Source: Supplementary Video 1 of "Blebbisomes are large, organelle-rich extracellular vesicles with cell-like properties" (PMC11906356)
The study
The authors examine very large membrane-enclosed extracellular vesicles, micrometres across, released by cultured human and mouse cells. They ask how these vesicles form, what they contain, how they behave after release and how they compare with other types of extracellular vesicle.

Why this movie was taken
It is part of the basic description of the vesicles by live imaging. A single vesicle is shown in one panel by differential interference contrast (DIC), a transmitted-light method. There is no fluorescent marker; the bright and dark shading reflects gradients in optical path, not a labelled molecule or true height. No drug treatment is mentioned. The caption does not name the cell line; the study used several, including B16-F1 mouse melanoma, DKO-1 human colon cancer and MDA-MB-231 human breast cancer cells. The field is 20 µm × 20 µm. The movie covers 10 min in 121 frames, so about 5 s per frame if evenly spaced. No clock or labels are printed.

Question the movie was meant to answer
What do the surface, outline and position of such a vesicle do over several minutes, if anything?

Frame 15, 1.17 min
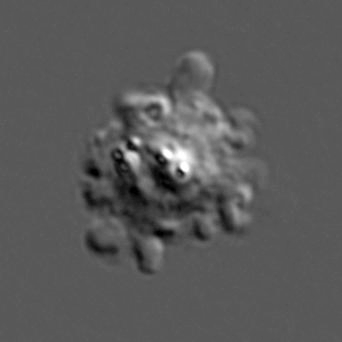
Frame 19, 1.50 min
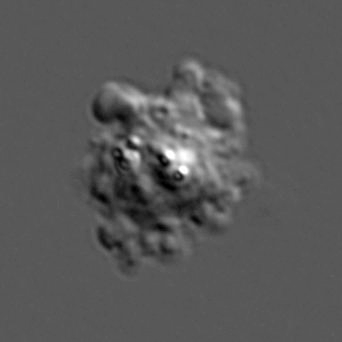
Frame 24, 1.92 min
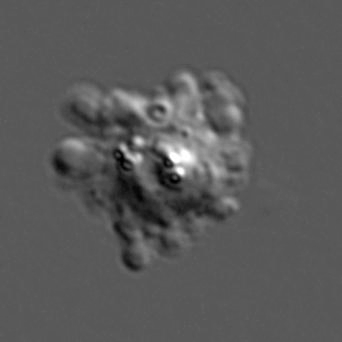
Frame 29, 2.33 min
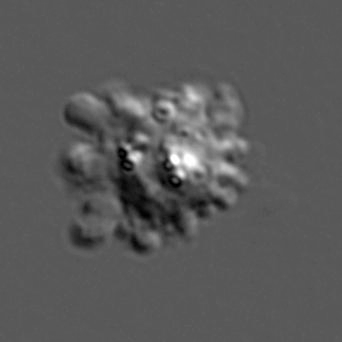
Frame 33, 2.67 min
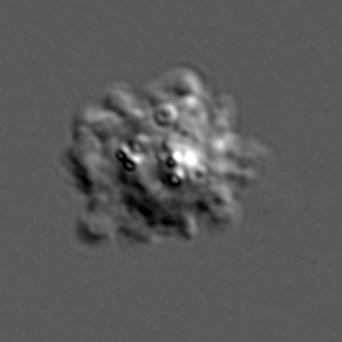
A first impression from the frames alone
The site of the largest bleb may circulate slowly around the vesicle, about once every 6 min. Seen: the most prominent blebs run upper left (about 1.2-1.4 min), left (1.67), lower left (2.0, 3.1), lower margin (3.5-3.75), lower right (4.6, 5.2-5.4), upper right (5.5), top (6.0). Later they run upper left or top (7.1-7.75), left (8.1), lower left (9.1), lower margin (9.6-9.9). This is one consistent rotational sense, and the left flank and lower margin each recur after about 6 min. Established: circus-like bleb circulation and travelling contractility oscillations occur in some cells and cell fragments. Inference: a slow wave of weakened cortex or contractility could bias otherwise local bleb cycles. This is compatible with the weak sector-to-sector opposition already noted, because a wave much slower than single blebs is hidden in step-by-step correlations. Caution: there are clear exceptions (top 2.42, left 4.17, top 4.4, upper right 6.08, lower margin 6.92, lower right 7.25). Only about 1.5 turns are recorded, and I chose the events by eye.

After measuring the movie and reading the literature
Largest blebs took turns around one vesicle
In one 10-minute movie of a blebbing extracellular vesicle, the ten biggest blebs appeared one after another in the same direction around its rim, at about 6.5 minutes per turn, while smaller blebs did not follow and a second vesicle showed no such order.

What failed or could not be run comes first. The cause cannot be tested, because nothing in this movie marks myosin, RhoA or actin. The pattern is absent from the one other vesicle that could be tested. It is absent when all 47 bursts count equally (p = 0.62), and the first half of the movie does not predict the second (p = 0.83, 0.13 and 0.20 for the top 10, top 15 and all bursts).

Blebs on this vesicle swell and retract all round its rim. The first reader proposed that the biggest one moves steadily round about every 6 min. I outlined the vesicle in every frame and located 47 bursts of outward growth.

For the largest blebs the order is there. The ten biggest bursts take 9 of 9 steps counter-clockwise, through about 1.4 turns, and fit a locus turning once in 6.5 min (R = 0.92; 0 of 3,000 random sets as extreme over six ways of counting). Across the 37 detector settings printed, the steps are 9/0 or 8/1 except in three. The interior turns by only 23°, and the other way, so the vesicle is not rolling. The order dissolves among smaller blebs: 12 to 7 steps at 20 bursts, 15 to 14 at 30, and a scan over counts gives p = 0.03.

I had first credited this to new blebs starting near recent ones with no preferred sense. That covers the weak fit of all 47 bursts, but reproduces the run of the ten largest in only 2 or 3 of 1,000 simulations. A slow wave of weak cortex, or a chain in which each large bleb favours the next site onward, both remain possible. So does chance in one short record chosen by eye.

Video 2 shows no order: 5 counter-clockwise and 4 clockwise steps among its ten largest bursts. This is a fair negative, because Video 1 degraded to the same sampling keeps its order in 7 of 7 subsamples. Video 2's outline does wind counter-clockwise (p = 0.02-0.04), but its bursts do not follow.

The source paper reports continuous, contractility-dependent blebbing; the text and five figures I opened plot no bleb positions over time. The nearest paper opened shows faster contraction waves circling mouse blastomeres and enucleated fragments.

I put real circulation of the large-bleb site in this vesicle at 50%. It rests on ten blebs, one vesicle and 1.4 turns. Longer movies of several vesicles, scored on large blebs only, with a myosin or RhoA reporter, would decide it.

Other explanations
1. Chance order, noticed by eye among many possible patterns (about 42%). For: the hypothesis came from this same movie, the scan of step order over counts gives only p = 0.03, the first half fails to predict the second, Video 2 is negative. Against: automatic detection without the reader's list finds it, and top-10 R survives correction for six counts.

2. Neighbouring re-use of cortex with no preferred sense (about 5%). For: bursts 0.5-1 min apart tend to be neighbours (cosine +0.17), and it accounts for the fit of all 47 (p = 0.09-0.10 at matched strength). Against: rejected for the top 6 to top 15 (p at most 0.007 at that strength).

3. Rolling, drift or DIC shading (about 3%). Against: net granule rotation 23° against about 500°, and clockwise; centre does not matter; static bias only 0.139.

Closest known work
PMC8982894 (opened) is nearest: contraction waves travel around mouse blastomeres at 80-150 s periods and continue at the same period and speed in enucleated fragments. Same: one-way travel round an isolated cortex without a nucleus. Differs: they tracked a wave directly in many cells; here only the order of large blebs in one extracellular vesicle, at about 6.5 min per turn. That vesicle case is what would be new.

PMC5532237 (abstract only): bleb sites predicted from cell geometry; no circulation described. PMC9337749 (opened): bleb review, no match for circus, rotat, circumferen or travel. PMC12540046 (opened): commentary, continual blebbing only. Classic circus movements of embryonic cells and oscillating cell fragments are recalled from memory and were not retrieved, so priority is not excluded.

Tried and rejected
Circulation of all blebs: unweighted p = 0.62. Local recruitment as a full explanation, preferred in my first draft: rejected for the top 10. Video 2 too coarse to see it: rejected by degrading Video 1. Outline measures (swept area, low-frequency asymmetry): no effect; mode 3 turns the opposite way to modes 1 and 2. Weak bias cannot be excluded: injected kappa 0.5 found 12% of the time, kappa 1 68%, kappa 2 always; in Video 2 at the standard threshold kappa 1 is found 59% and 1.5 92%.

